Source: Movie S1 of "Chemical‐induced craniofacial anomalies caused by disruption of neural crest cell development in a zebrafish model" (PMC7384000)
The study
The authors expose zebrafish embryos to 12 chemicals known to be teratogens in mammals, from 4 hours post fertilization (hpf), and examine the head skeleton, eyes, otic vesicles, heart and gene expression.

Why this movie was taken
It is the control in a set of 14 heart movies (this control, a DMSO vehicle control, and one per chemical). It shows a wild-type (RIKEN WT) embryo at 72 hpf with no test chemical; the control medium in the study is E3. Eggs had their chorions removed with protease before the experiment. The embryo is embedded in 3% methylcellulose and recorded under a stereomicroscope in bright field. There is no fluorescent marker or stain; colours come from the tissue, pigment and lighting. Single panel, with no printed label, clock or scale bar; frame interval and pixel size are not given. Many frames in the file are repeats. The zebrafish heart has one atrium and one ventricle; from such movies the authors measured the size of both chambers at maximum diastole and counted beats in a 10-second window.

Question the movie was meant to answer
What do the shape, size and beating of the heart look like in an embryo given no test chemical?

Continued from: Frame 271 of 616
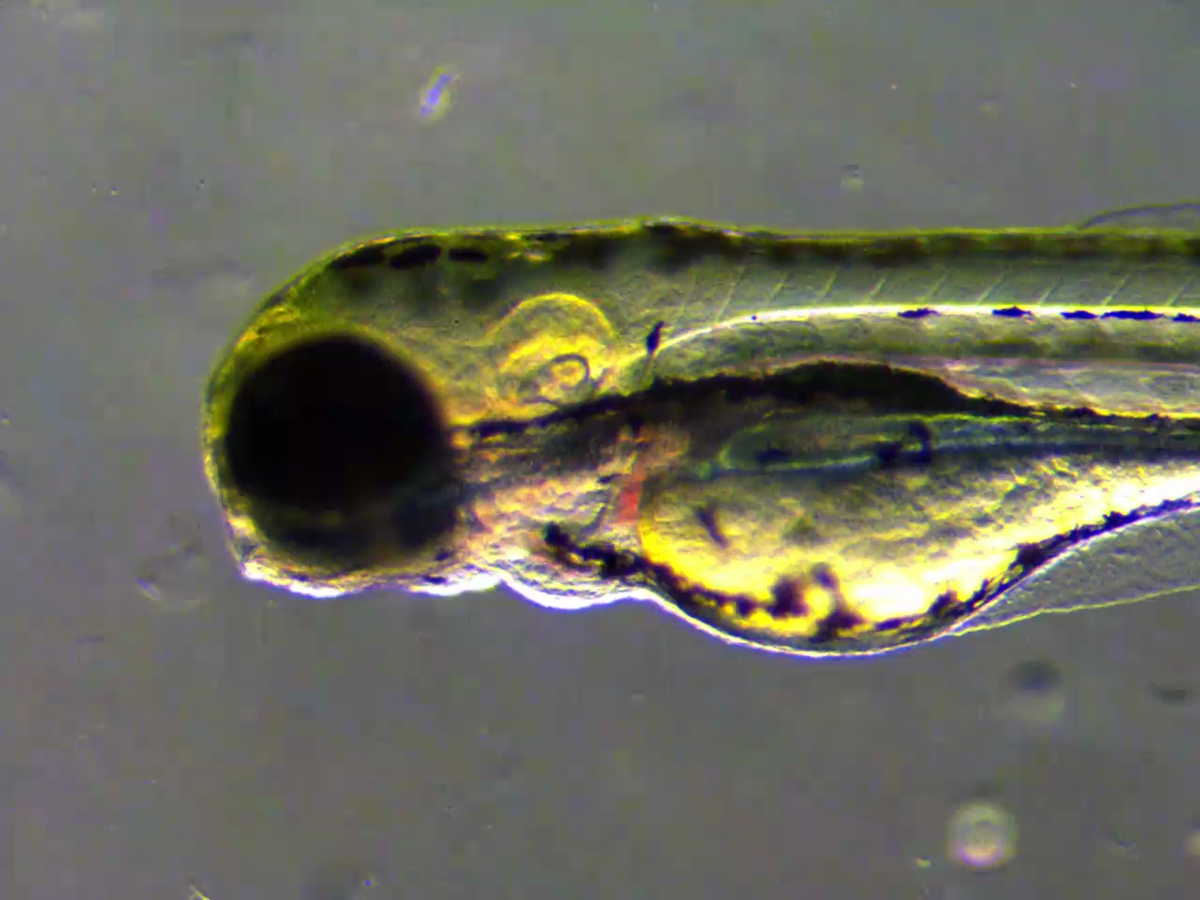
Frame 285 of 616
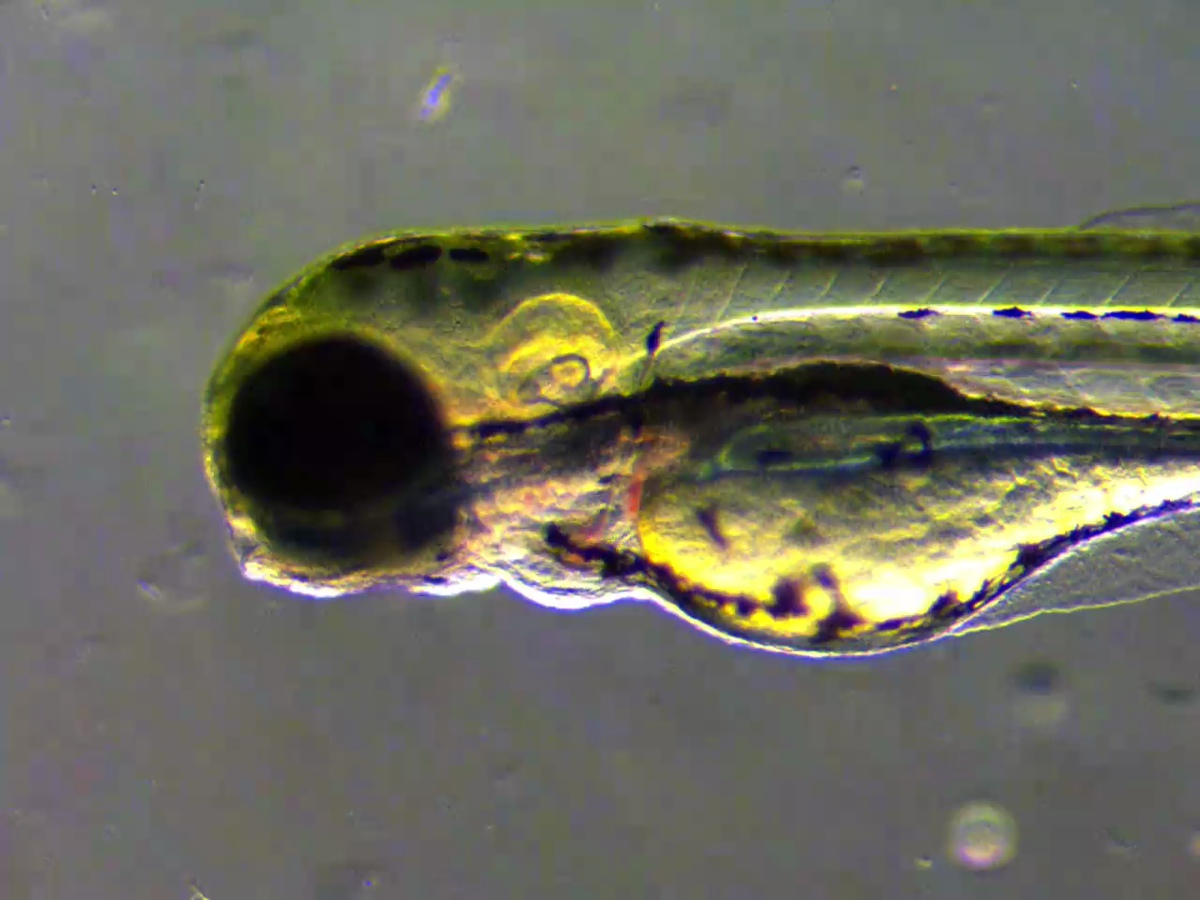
The heart fills its atrium and is then caught mid-contraction, with blood on its way to the ventricle. From the compact band at the yolk, venous blood spreads gradually down and forward to the pericardial pigment. By the current frame the strip beside the yolk has abruptly thinned, yet blood still lies forward among the pigment cells and in the gap between them, and the presumed ventricle beneath has only just begun to redden.

This is the same intermediate state seen in the previous beat, so it is unlikely to be a chance appearance. It strengthens the case for contraction sweeping from the venous inflow towards the atrioventricular canal, although atrial twisting would also repeat each beat.

The ventricular region stays pale throughout atrial refilling, suggesting that little blood enters it passively and that the atrial beat does most of the filling. Doppler echocardiography of older zebrafish, up to adults, also shows atrial contraction dominating ventricular filling (PMC5278526). A small passive inflow could be hidden here by pigment.

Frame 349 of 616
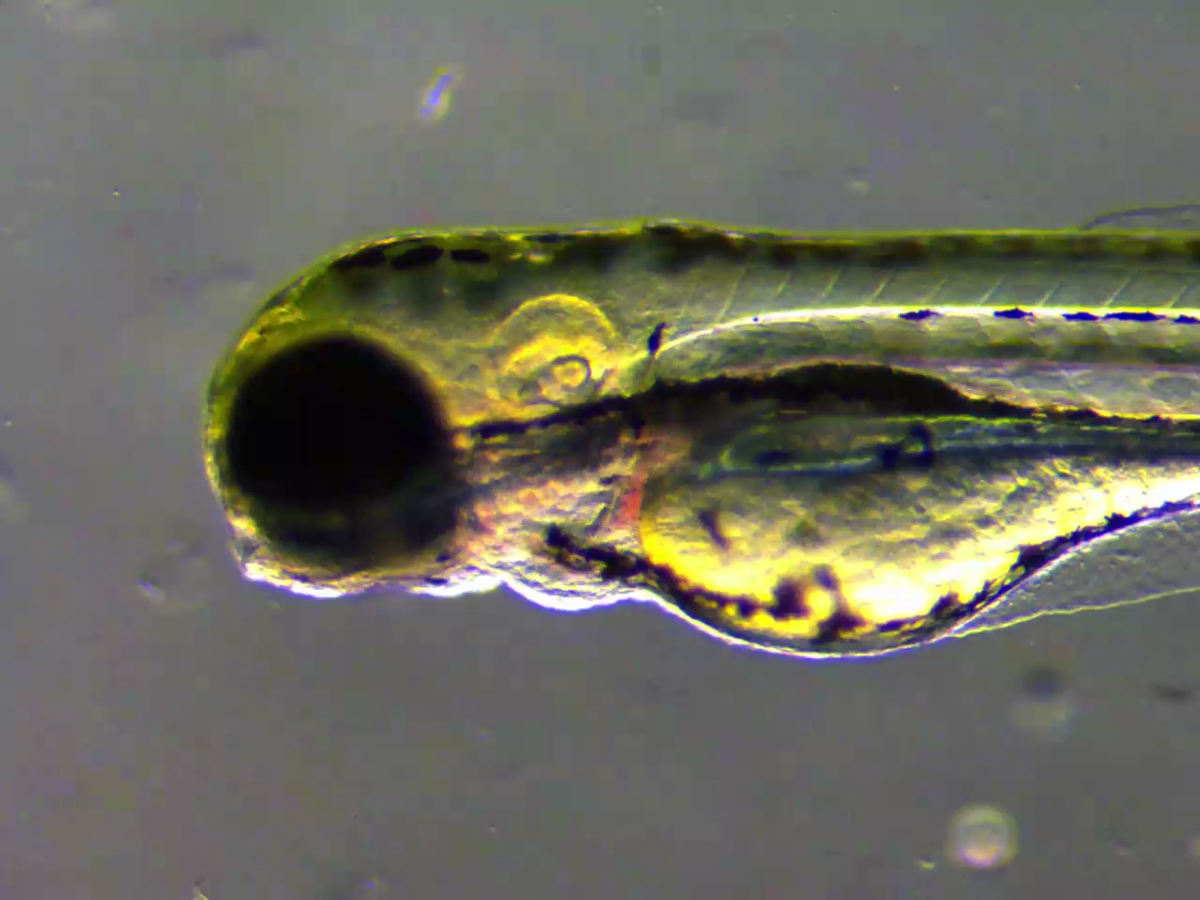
The heart completes the transfer it was making in the previous frame, beats three more times, and is now partway through atrial refilling while the ventricle ejects. In each of these beats, venous blood spreads down and forward from the yolk until the atrium is distended, then the strip beside the yolk thins while blood remains forward among the pigment cells. The inflow-to-canal contraction order is therefore consistent, although twisting is still not excluded.

In the latest beat, blood reddens the ventricular patch, and the strip at the yolk begins to widen while that patch is still tinted. At that same moment tint spreads into the tissue in front of the pigment, probably the outflow tract. Atrial refilling and ventricular ejection therefore begin close together. Suction from ventricular shortening remains possible, but venous pressure and relaxation of the atrial wall could start the refill equally well; the images are too coarse in time to separate them.

The ventricle fills after every atrial beat, and the pericardium stays snug.

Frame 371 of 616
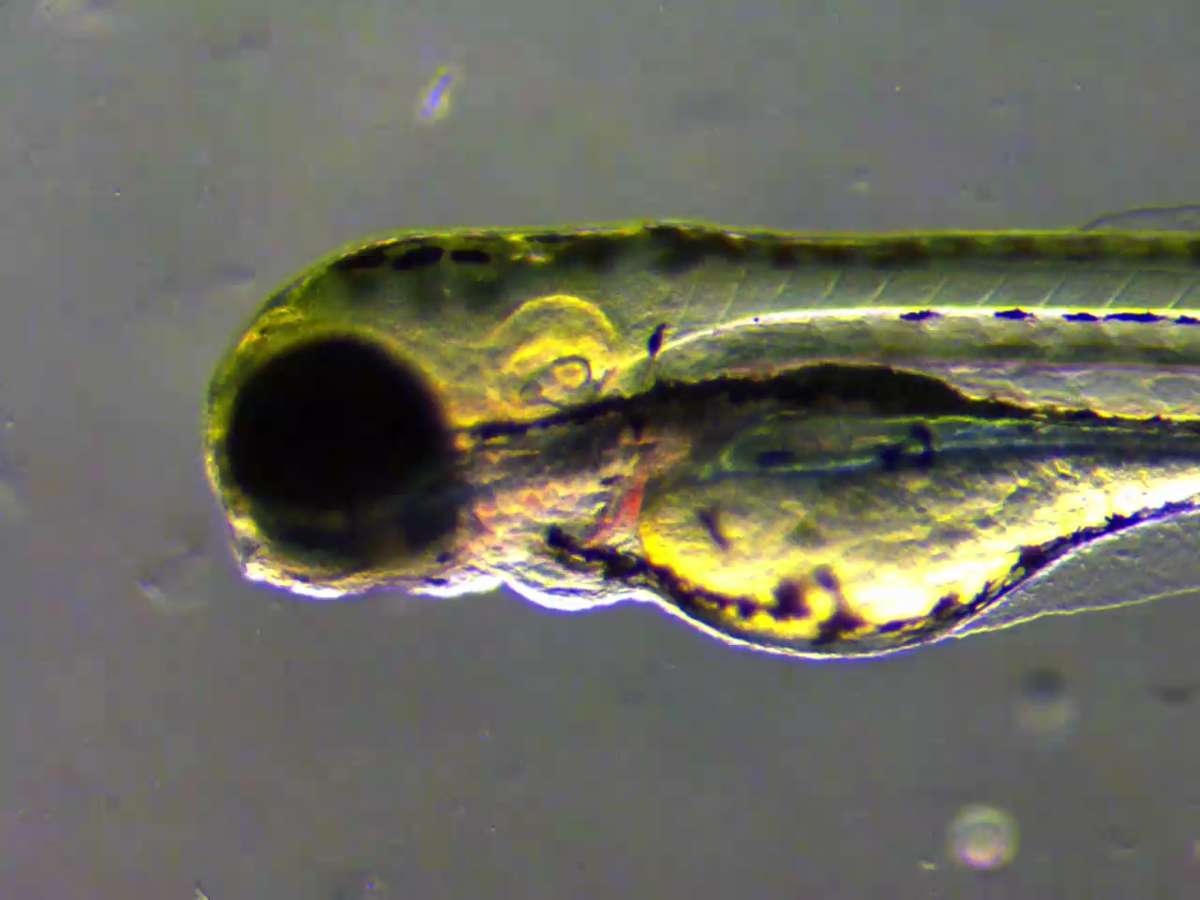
The heart completes one more atrioventricular cycle and ends with the atrium nearly distended, further into filling than in the previous frame. The strip first widens, then thins beside the yolk while blood lies forward among the pigment cells, again showing inflow-first emptying. The presumed ventricle reddens beneath the pigment, stays tinted as the atrium begins to refill, then pales.

Atrial filling continues after that patch has faded, with blood still spreading down and forward. Ventricular shortening therefore probably cannot account for the last part of filling; venous pressure and a compliant atrial wall are the likelier causes, though pigment could hide late ejection.

The blood's route, from the yolk forward and then beneath the pigment, fits a compactly looped heart with the ventricle below and ahead of the atrium. In other studies, many toxicant-exposed embryos instead have stretched, poorly looped hearts inside swollen pericardia. This side view cannot show whether looping is correct from left to right.

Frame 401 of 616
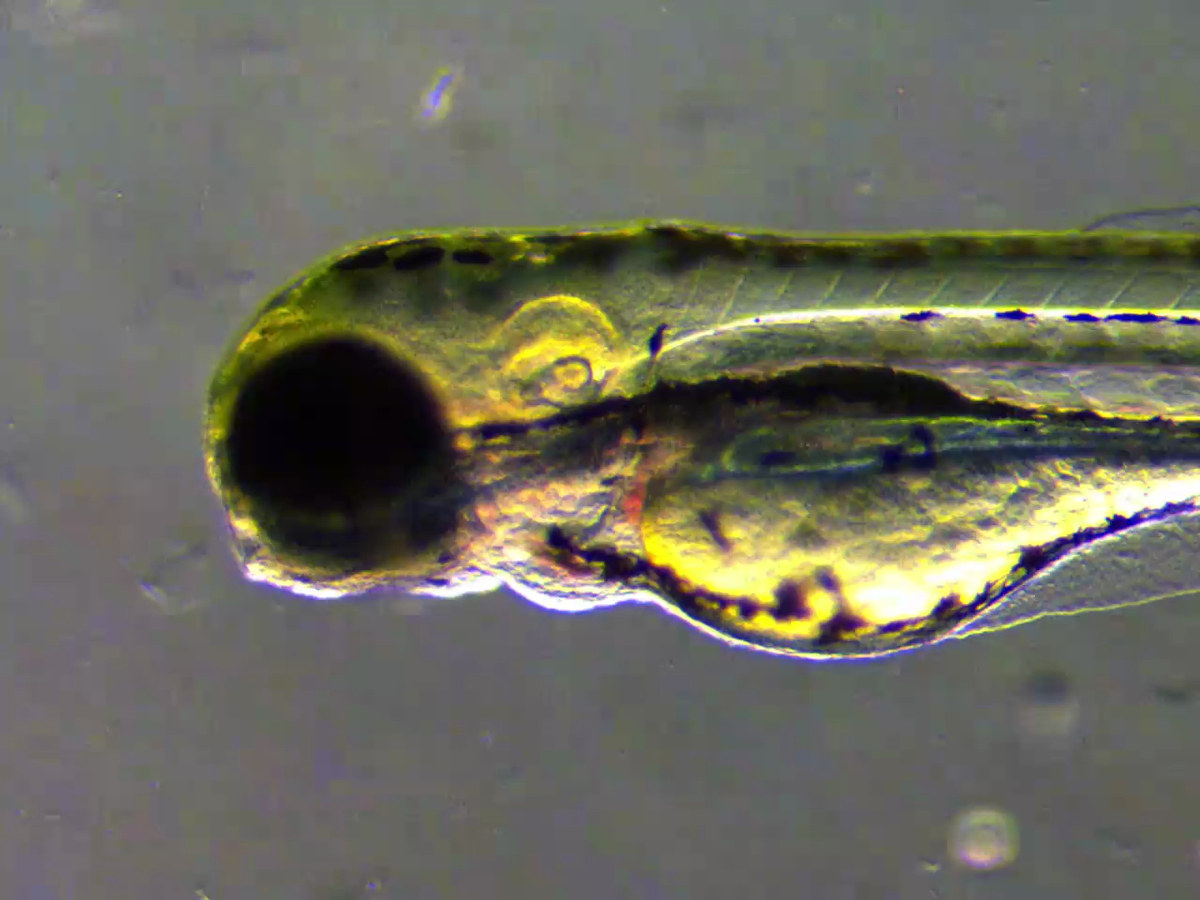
The heart contracts its atrium twice in this interval, so the nearly full atrium of the previous frame has emptied, refilled and emptied again, and the ventricle is now filled. In the latest cycle, the presumed ventricle starts tinted beneath the pericardial pigment and pales as venous blood spreads down and forward into the atrium. Both times, the atrial strip thins beside the yolk while blood remains forward near the pigment, and the ventricular patch then returns.

The chambers change over without a clear pause. The ventricular patch is already red while the last forward atrial blood is still crossing at the pigment; by the time that blood has cleared, the strip at the yolk is widening again. The inflow end of the atrium has therefore probably begun to relax as its canal end finishes contracting, as a travelling wave would produce. The atrioventricular valve that should stop blood returning is not visible.

Visible atrial filling occupies about two thirds of this cycle, in line with earlier beats, though repeated frames make the fraction rough. Conduction again looks one-to-one, and the pericardium remains snug.

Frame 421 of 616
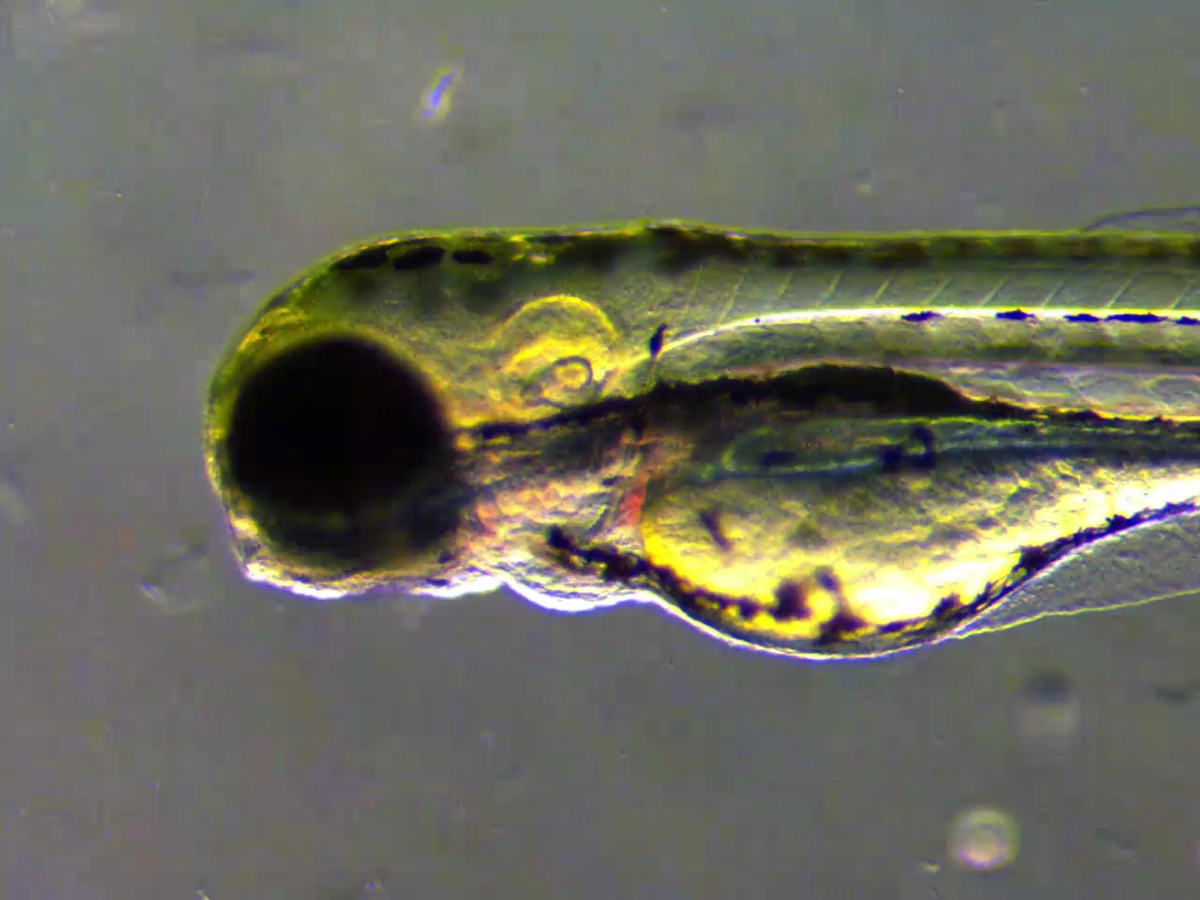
The heart completes another atrioventricular cycle and has just begun the next, with the ventricle ejecting and the atrium refilling. From the filled-ventricle state of the previous frame, the patch beneath the pericardial pigment fades quickly, while venous blood widens the strip at the yolk and spreads down and forward. The strip then thins beside the yolk while a patch of blood stays forward at the pigment, another clear inflow-first emptying, and the ventricle reddens again. By the current frame that patch has partly faded.

The ventricle looks filled only briefly and pale throughout atrial filling, again consistent with atrial contraction supplying most of its blood. As it pales, tissue further forward, between the ventricle and the eye, reddens slightly, so part of the ejected blood can be followed into what is probably the outflow tract and ventral aorta. Higher up, the reddish tissue behind the eye, perhaps the pharyngeal arches, keeps a nearly steady tint. In fish, the compliant bulbus arteriosus at the outflow protects the gill vessels from pulse pressure (PMC8596013), and it may already smooth delivery here, but static tissue colour would also hide a pulse.

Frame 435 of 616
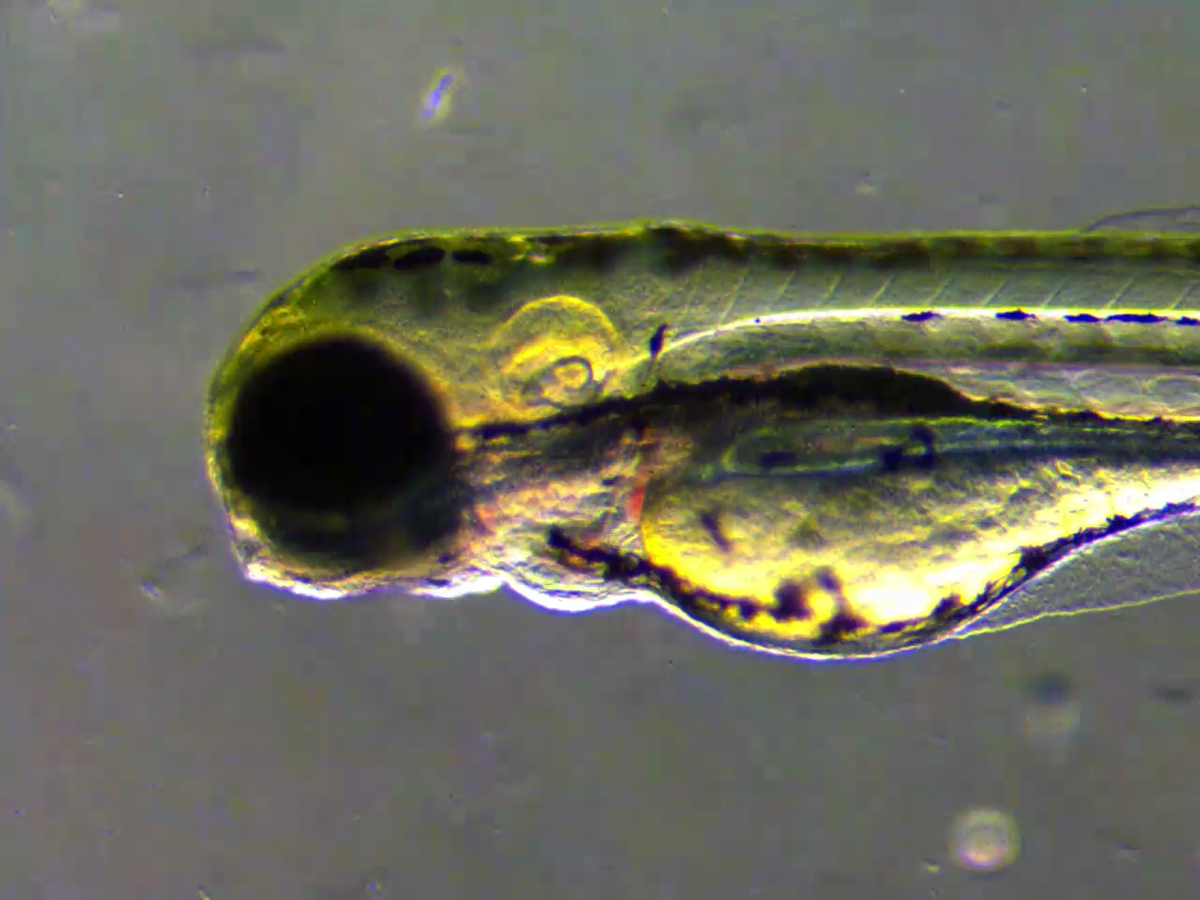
The heart fills its atrium once more and is caught as atrial contraction proceeds, so this interval covers filling and the start of emptying rather than a whole beat. Venous blood widens the compact strip at the yolk, spreads down and forward, and reaches the pericardial pigment. By the current frame the strip beside the yolk has thinned abruptly, while tint remains forward by the pigment and in the gap within it, and the presumed ventricle is only beginning to redden. This inflow-first state, seen in the previous beat too, supports a wave running from the venous inflow towards the atrioventricular canal, although twisting could still mimic it.

A thin reddish streak continues dorsally from the strip, possibly blood in the common cardinal vein. It does not visibly swell as the atrium contracts, so there is no sign of large reflux, but small backflow would be missed.

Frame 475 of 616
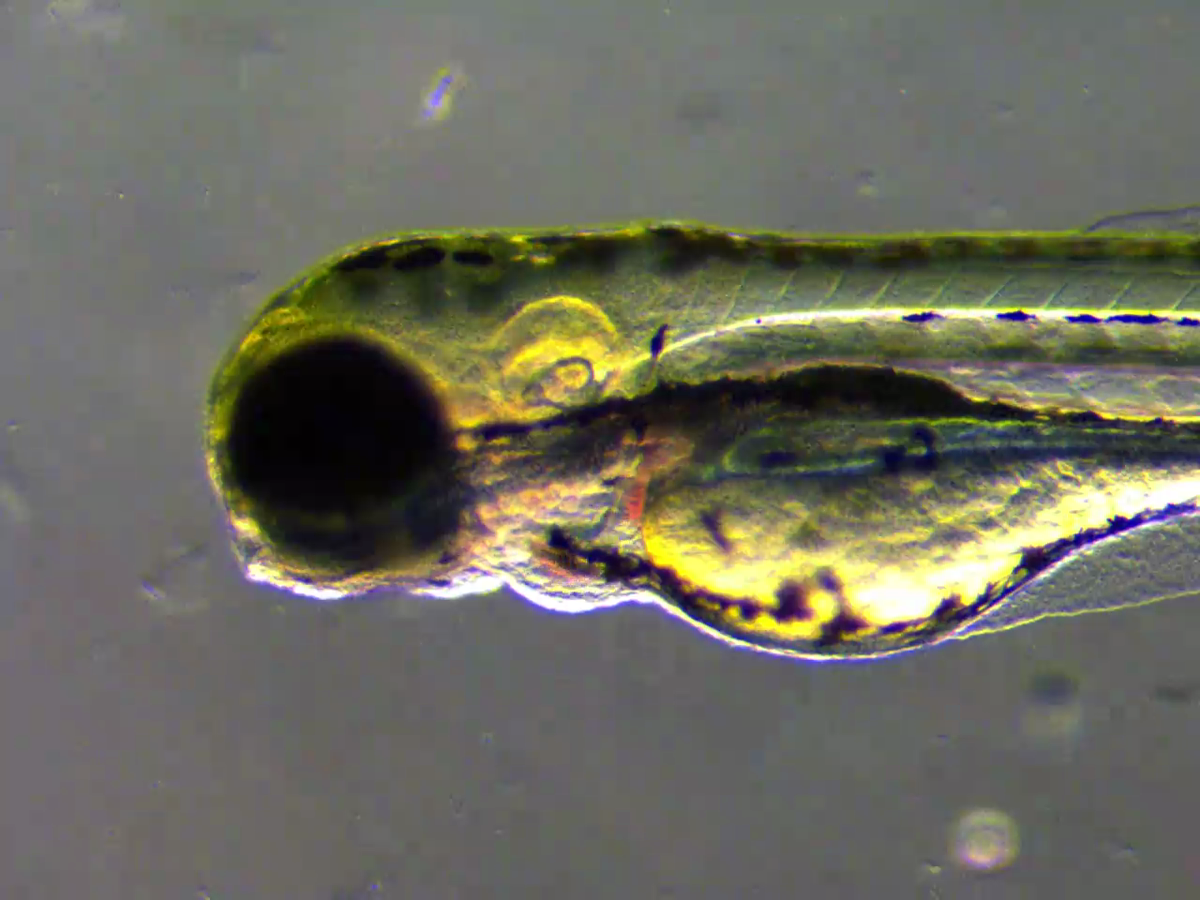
The heart finishes the contraction under way in the previous frame and beats twice more; it is now caught with its ventricle filled and its atrium compact. In the latest cycle, the presumed ventricle starts tinted beneath the pericardial pigment and pales as venous blood spreads from the yolk toward that pigment.

The strip beside the yolk widens early and then changes little, but the forward atrium keeps reddening until just before it empties. The chamber therefore seems to fill from the inflow end forward, and the last forward filling comes as the strip is already thinning, so early atrial contraction probably adds to it.

As the strip thins beside the yolk, blood is visible above the pigment and through a gap in it, then lies beneath it. The atrioventricular canal therefore probably sits behind these pigment cells, which would explain why its valve stays hidden. The ventricle regains a similar tint at both ends of the cycle, consistent with steady filling, although tint cannot measure volume.

